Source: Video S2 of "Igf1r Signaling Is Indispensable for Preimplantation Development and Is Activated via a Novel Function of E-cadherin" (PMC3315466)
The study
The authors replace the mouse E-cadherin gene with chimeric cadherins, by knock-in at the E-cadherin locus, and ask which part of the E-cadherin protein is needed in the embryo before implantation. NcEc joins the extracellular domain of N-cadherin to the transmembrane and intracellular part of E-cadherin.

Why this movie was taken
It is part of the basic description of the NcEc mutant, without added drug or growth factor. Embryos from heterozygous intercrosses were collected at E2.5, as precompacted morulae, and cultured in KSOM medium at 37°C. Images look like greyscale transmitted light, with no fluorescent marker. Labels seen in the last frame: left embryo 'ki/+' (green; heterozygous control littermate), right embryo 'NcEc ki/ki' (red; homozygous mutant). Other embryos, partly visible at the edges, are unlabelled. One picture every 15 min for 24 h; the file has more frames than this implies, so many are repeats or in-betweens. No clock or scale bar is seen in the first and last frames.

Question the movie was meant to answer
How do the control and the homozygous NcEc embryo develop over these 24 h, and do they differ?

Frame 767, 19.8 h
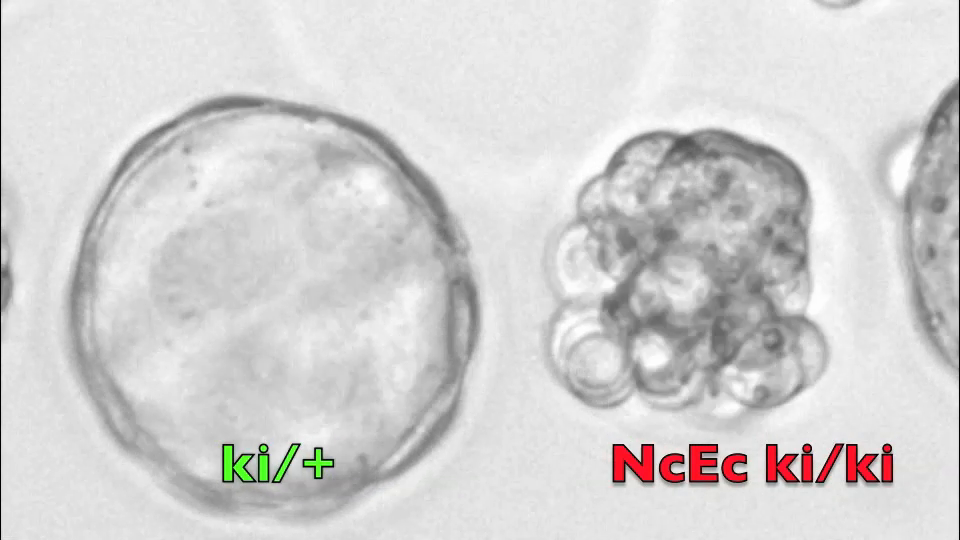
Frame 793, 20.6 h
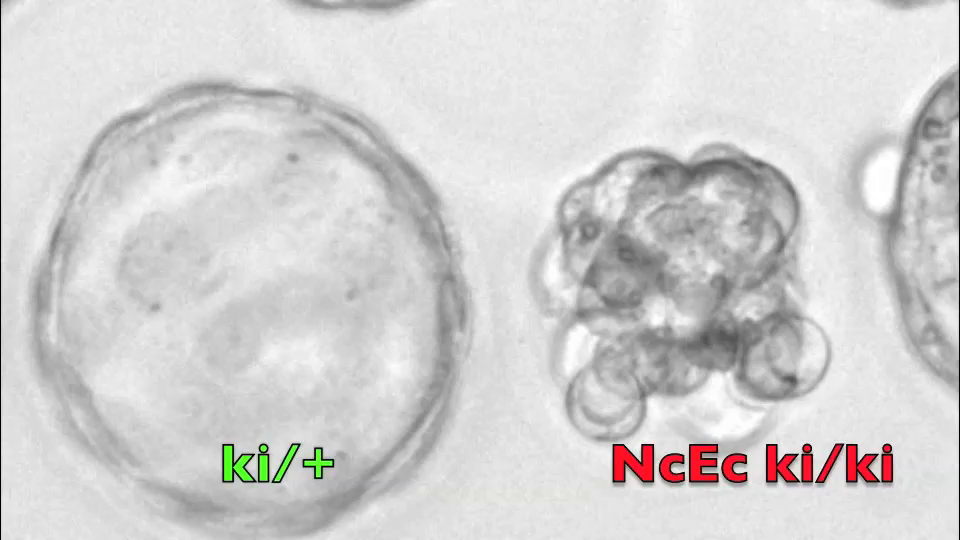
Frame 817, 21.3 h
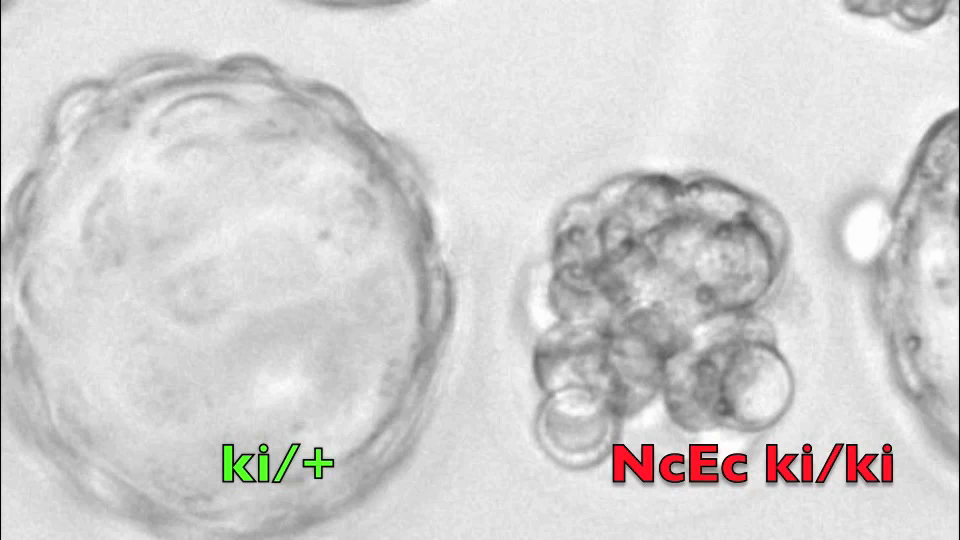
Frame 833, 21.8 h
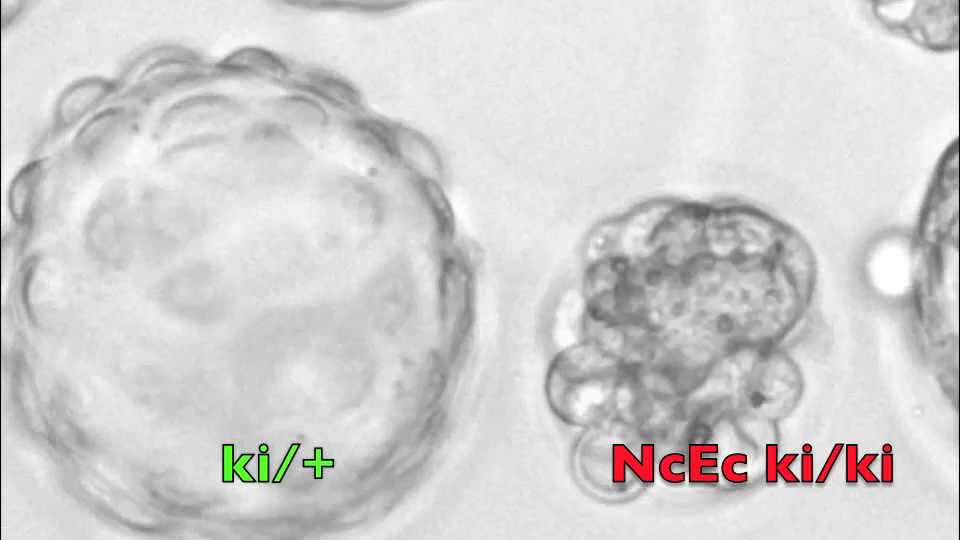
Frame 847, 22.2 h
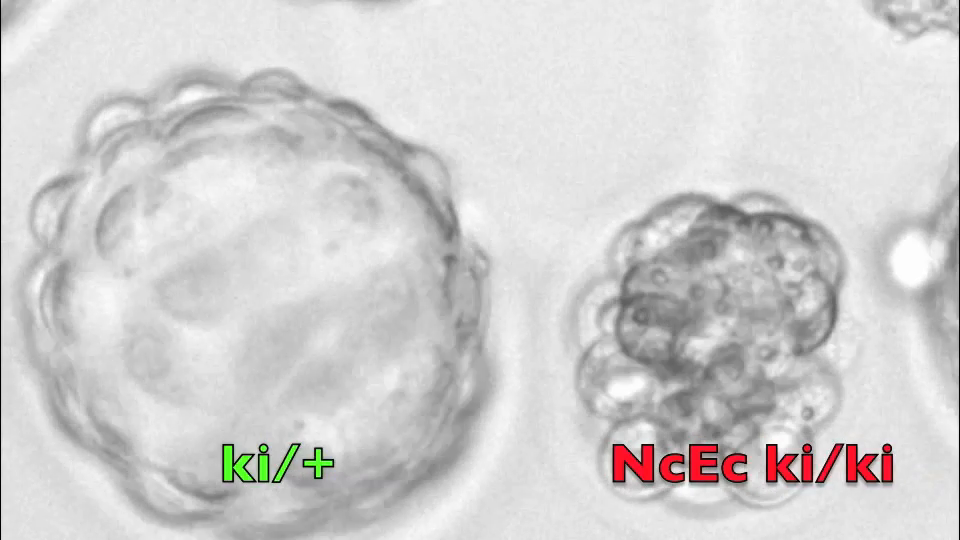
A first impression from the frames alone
Mutant lobes take on a signet-ring form, with a clear sphere and granular cytoplasm pushed aside. Seen: a lobe with nested smooth outlines is present from about 19.5 h, and by 20.6 to 21.3 h the opposite lower lobe holds a clear sphere with granular material pushed to one side. Both persist while neighbours move. Established: adhesion-defective mouse embryos occasionally form vacuoles, as cited in the notes. Inference: outer cells may retain apical ion and water transport but deliver fluid into an intracellular lumen because no shared seal exists. Appearance in two lobes within about an hour might mean a stage-dependent switch in transport. Dying cells with blebs could look the same.

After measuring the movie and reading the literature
Mutant surface cells look vacuolated, as already reported
Late in the movie, two loosened surface lobes of one NcEc mutant embryo each show a large clear sphere with granular material beside it; the authors already described vacuolated outer cells in this movie and read them as a sign of programmed cell death, and nothing in the movie tests the proposed self-pumping.

No test of cause was possible. These are transmitted-light pictures in one focal plane, with no death marker, tracer, membrane label or pump block. What follows is a confirmed appearance, in two of two named lobes of one untreated NcEc embryo.

On the left, a smooth inner circle inside a smooth outer outline is visible from about frame 757 and moves with the lobe until about 871. On the right, a granular cell marked by two dark granules gains a clear compartment from about 771. At 801-815 a clear sphere lies in or over it, with dark material as a crescent. Sixteen hand-chosen circles are all brighter than body and medium, and 14 are smoother than the body median, but only 11 are in its smoothest fifth. Automatic circle fits barely exceed background. Pale lobes also occur in the control morula and earlier in the mutant, so brightness alone proves nothing; the nested form, judged by eye, carries the observation.

Other clear bodies appear in the same embryo at other times, so the two lobes are not evidence for a timed switch. The hour scale is doubtful: 160 picture changes would span about 40 h at 15 min each. On the right, an early clear cap outside the granular body leaves an overlapping bleb or neighbour possible.

None of the five other movies shows an untreated NcEc homozygote. Comparable spheres occur in one of two E-cadherin-null embryos, and in none of three treated NcEc or EcNc embryos sampled. Treatment changes survival and cavity formation together, so this does not separate the explanations.

The paper already says of this movie that outer cells 'rounded up, vacuolated and became scattered', and takes this as a sign of programmed cell death, supported by caspase-3 and bleb images and by a moderate rescue with a caspase-3 inhibitor. Those stains are on other embryos, not these lobes.

Self-pumping is plausible, because pump and aquaporin are present in NcEc. But ZO-1 is also reported in place, which weakens the 'no seal' premise. The idea is not new: PMC8096435 showed mouse embryos inflating vacuoles with this machinery, and cites this paper for vacuoles when adhesion fails. Only a frame-by-frame description of two lobes is added. The appearance is real, ordinary for this mutant and already in print.

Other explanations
Percentages overlap because mechanisms can coexist.
1. Living polarised cells pump fluid into an intracellular compartment (first reader), about 25% as a contributing mechanism. For: Na+/K+-ATPase, Aqp3, ZO-1 and ezrin are shown and reported without obvious difference in NcEc (Fig 3C); single-celled Myh9/Myh10 mutant or fused embryos inflate vacuoles, and the mutants' vacuoles carry ATP1A1 and AQP3. Against: ZO-1 is reported in place in NcEc, which weakens the premise that no seal exists, although loosened late cells were not examined separately; no growth rate could be measured; death-blocking drugs restore a shared cavity.
2. External bleb or overlapping clear cell: about 35% for the right lobe, 20% for the left. At 755-765 the right clear cap lies outside the granular body.
3. Small lumen trapped between two cells: about 15%.
4. Focus or lens effect alone: about 10%. Pale lobes occur in the control too, but the nested outline persists and moves with the lobe.
5. Synchronous stage switch in transport: under 5%. Other clear bodies occur at other times.

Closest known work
Nearest: PMC3315466, the source (opened): same movie and same vacuolated outer cells; it reads them as programmed cell death and does not describe single-cell form. PMC8096435, Myh9/Myh10, eLife 2021 (opened): single-celled mutant or fused embryos accumulate fluid in inflating vacuoles, so fluid accumulation is cell-autonomous; it cites Bedzhov 2012 and Stephenson 2010 for occasional vacuoles in adhesion-defective mouse embryos, and Vega-Salas 1988 for vacuolar apical compartments. Same idea as the first reader; different genotype, with markers. PMC6912163 (opened): normal embryos secrete cytoplasmic vesicles into the intercellular space at cavity onset, still seen under ouabain. PMC9627164 (search entry only): vacuolization in human embryos. Stephenson 2010 and Vega-Salas 1988 were not opened. Left as new: only the frame-by-frame description of two lobes in one embryo.

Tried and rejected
Hough tracking for a growth curve: near false-positive level, jumps between outlines. Texture as a stand-alone test: smoothest fifth in only 11 of 16. Brightness as a specific sign: weakened by pale lobes in the control. Whole-embryo bright-area scan: invalid reference, control rises too. Two-lobe synchrony: rejected. Repeated-frame artefact: rejected, the form is in many distinct pictures.

